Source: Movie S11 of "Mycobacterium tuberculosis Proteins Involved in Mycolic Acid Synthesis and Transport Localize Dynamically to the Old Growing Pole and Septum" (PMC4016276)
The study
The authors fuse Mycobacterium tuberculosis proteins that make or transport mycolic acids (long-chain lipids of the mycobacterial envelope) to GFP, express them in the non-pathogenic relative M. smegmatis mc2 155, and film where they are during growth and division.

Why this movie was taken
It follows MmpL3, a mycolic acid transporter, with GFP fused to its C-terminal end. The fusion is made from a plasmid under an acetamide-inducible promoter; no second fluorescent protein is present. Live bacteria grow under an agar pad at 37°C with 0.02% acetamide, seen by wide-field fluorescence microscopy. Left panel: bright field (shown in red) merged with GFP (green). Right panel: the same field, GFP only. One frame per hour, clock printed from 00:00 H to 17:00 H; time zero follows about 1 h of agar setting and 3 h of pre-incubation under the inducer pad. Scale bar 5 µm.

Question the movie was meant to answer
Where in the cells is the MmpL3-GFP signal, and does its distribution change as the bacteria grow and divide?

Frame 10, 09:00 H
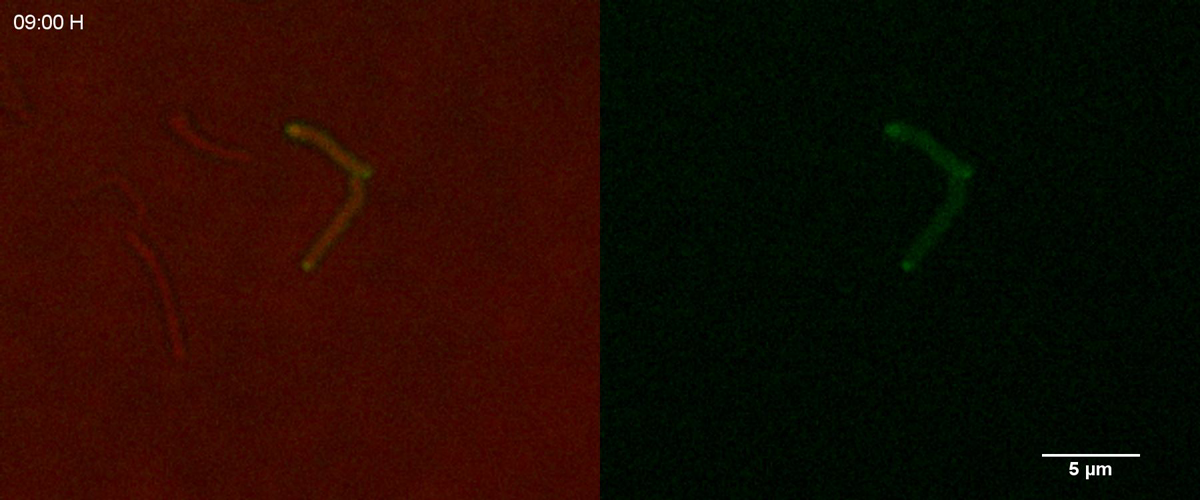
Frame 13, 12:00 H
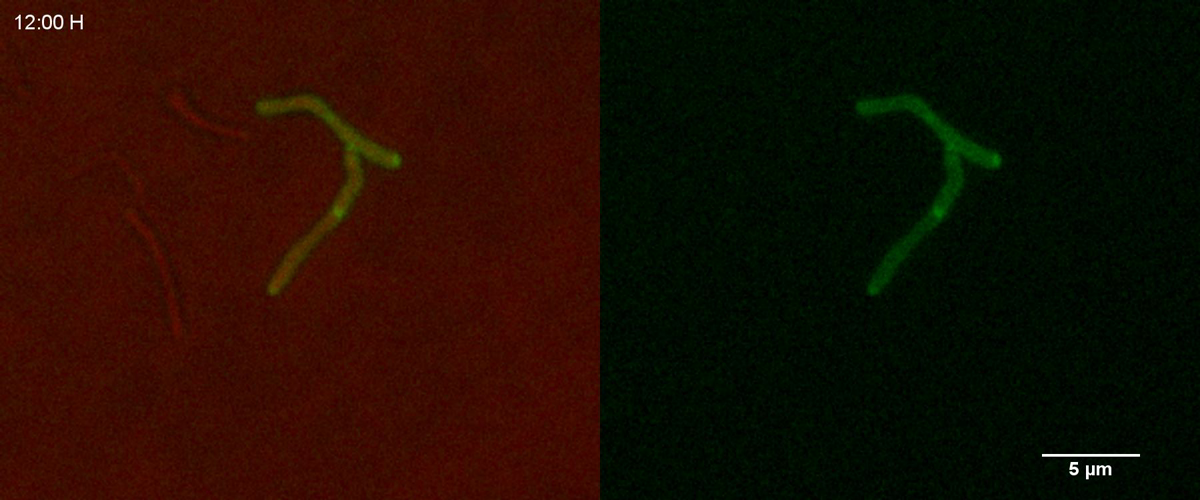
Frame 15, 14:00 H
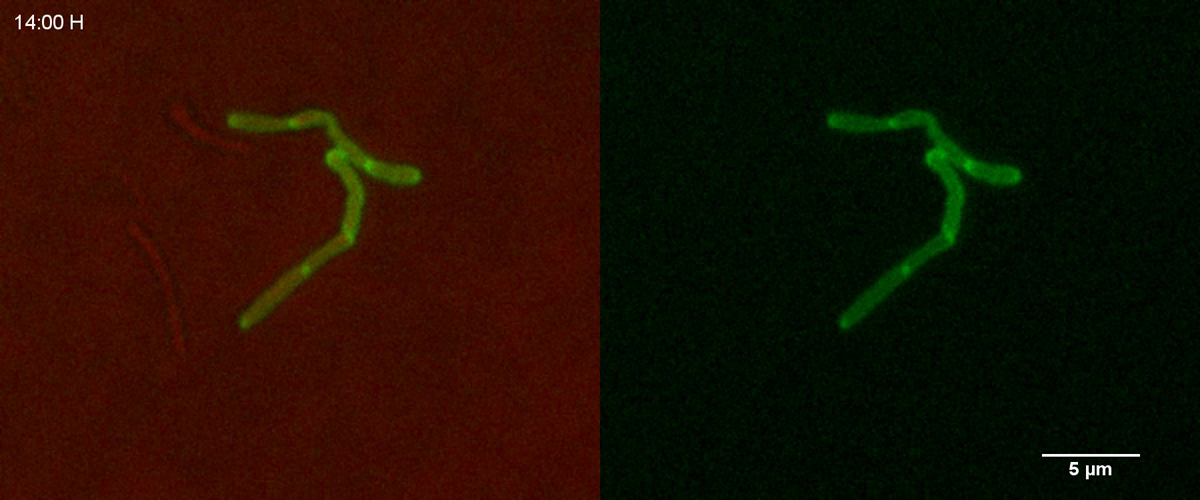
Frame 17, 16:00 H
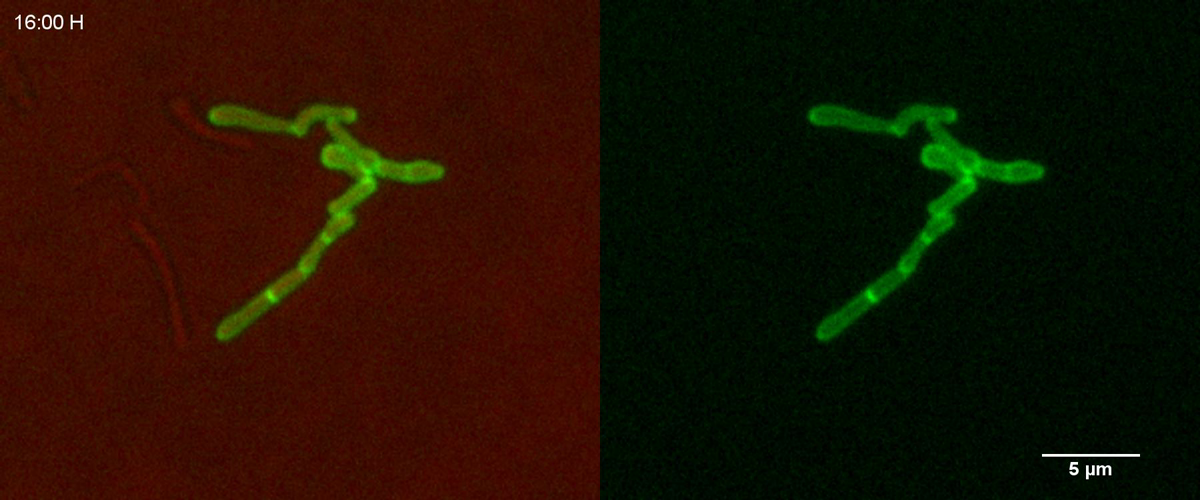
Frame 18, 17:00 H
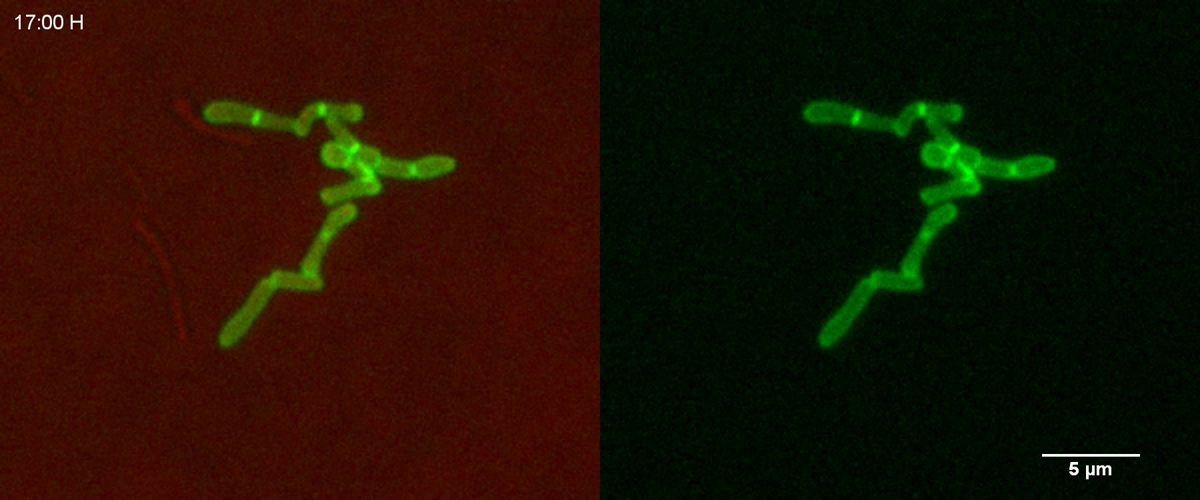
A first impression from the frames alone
Septation outruns elongation, so cells shorten generation by generation as MmpL3-GFP accumulates. Seen: combined length roughly doubles in 4.5-5 h, but new MmpL3-GFP bands come about every 2.5-3 h after 11:00. The founder divided at about 7.5 µm. By 17:00 at least 13 compartments share about 33 µm, many only 2-3 µm long, and some start a septum before sisters have moved apart. Inference: division has come loose from the usual added length, perhaps because excess MmpL3-GFP, or excess mycolate export at septa, promotes septation or slows polar growth. Exit from lag with stored division capacity, light stress or pad conditions could do the same. The shortening follows the rise in fusion, but time and expression are confounded.

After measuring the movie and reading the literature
Bacteria making extra MmpL3-GFP divide short
In one filmed family of mycobacteria, cells filling up with a tagged mycolic-acid transporter come to divide at about half the length of their ancestors and grow somewhat fatter, a look already known from cells starved of that transporter, but whether the tagged protein causes it is untested.

The first reader saw something real, in one family. In S11 one founder reaches 7.8 µm, forms a septum at 07:00, and leaves 14 compartments over about 35 µm at 17:00. Because a mean taken just after a wave of septa is always low, I measured mothers at first visible septum: 7.8 µm (n=1), 8.0-8.5 (n=2), mean 5.9 (n=4), mean 4.3 (n=6). Three of three outer arms also widen, so volume at septation falls by about a third, not a half.

The missing tests come first. There is no uninduced, dose-series or transport-dead control, and each movie follows one family. Cause and mechanism are therefore inference.

What the other movies allow is a comparison. GFP with mCherry-Wag31 (S6) also loses length early, then holds at about 6 µm (n=5 outer cells). The other MmpL3-GFP movie, S12, septates at 3.2-4.6 µm (n=11), and 6 of 6 of its outer cells are shorter than all 5 late outer cells of S6. But S12 is short from the start, so the progressive fall is seen in only 1 of 2 families. In S11 itself only 1 of 3 late outer cells is clearly below the S6 range; the shortest others are inner cells, not measured in S6. The truncated N10 fusion (S13) is intermediate at 4.6-6.3 µm (n=5). GFP alone (S1) and GFP-MabA (S2) stay long and thin.

The proposed push on septation is not supported. S12 outer cells septate every 4-5 h yet are short, while total length takes about 8 h to double, against 3.5 h in S6. Slower polar elongation fits better. Against it, S11 slows only from 4.2 to 5.1 h per doubling, and GFP-only S1 also takes about 4.2 h; S12 carries an extra Wag31 fusion; two of eight S11 cells born at the third wave had not septated by the end.

The paper discusses where MmpL3 sits; Fig. 7 shows short cells without comment. The nearest known result is that mmpL3-depleted M. smegmatis becomes progressively shorter and wider with less polar growth (PMC9678360); knockdown elsewhere agrees (PMC7647400). What remains new is only that the same shape appears where MmpL3 is added. A sole-copy MmpL3-GFP supports viability (PMC6656915), and another tagged MmpL3 left size normal (PMC10148836), so level or construct must matter if the effect is real.

Decisive test: an acetamide series with GFP-only, N10 and transport-dead full-length fusions, without Wag31 fusion, tracking added length and interdivision time with a membrane dye.

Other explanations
1. Over-long founder returning to its usual size. For: S6 falls too, from 8.95 and 6.75 µm (n=2; one end hidden) to about 6 µm; S11 early growth equals the control. Against: S6 stays near 6 µm, S12 septates at 3-4.6. Explains the first part of the S11 fall; 25% as the whole.
2. Any overexpressed membrane protein. For: N10 (S13) septates at 4.6-6.3 µm (mean 5.3, n=5) and grows slowly. Against: longer than S12. 20%. N10 is not a proven inactive transporter.
3. Light, acetamide or pad exhaustion. Against: S1, S6 and S2, also filmed hourly with the stated pad method, stay longer and thinner. S2: one arm, 8.5 and 9.0 µm, n=2, measured shortly before snapping, so not strictly comparable. 10%.
4. Excess mycolate export drives septation. For: S11 late waves come close together. Against: S12 septation is slow. Under 5%.
5. Septum-marker bias: Wag31 may reach the septum after MmpL3 and so inflate S6 lengths; affects the comparison, not the fall within S11.

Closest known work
Nearest, opened in passages: PMC9678360. mmpL3-depleted M. smegmatis becomes "progressively shorter and wider" and incorporates less material at the poles. Same species, gene and shape change; there the protein is removed, here a tagged M. tuberculosis copy is added. Its abstract says MmpL3 overexpression does not restore old-pole growth in cells lacking lamA.
PMC7647400 (passages): mmpL3 knockdown shortens cells, often with bulging.
PMC6656915 (passages): M. tuberculosis MmpL3-GFP as sole copy supports viability, which argues against a dead fusion; no length effect in the passages read.
PMC10148836 (passages): MmpL3-mVenus plus Wag31-mCherry has wild-type growth rate and cell size. This counts against a general effect of tagged extra MmpL3.
PMC3073907, PMC3438161, PMC5506092: search hits only, not opened.
Left as new: only the same shape in two families carrying extra MmpL3-GFP.

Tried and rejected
Mean compartment length alone (biased after a septation wave). Width traces in frames 10-12 (misplaced). Skeleton length in dim early S11 and blurred late S13 (unusable). GFP width between cytosolic and membrane fusions (labels differ). S1 septation lengths (septa invisible). One S6 entry in a check, "07 left outer" 4.64 µm, was a newborn cell with no septum and is excluded, so the S6 all-cell mean of 6.32 there is not used. One S6 septum (low outer, 09:00) is inferred from snapping in the next frame. Faster septation as the cause: not supported by S12.

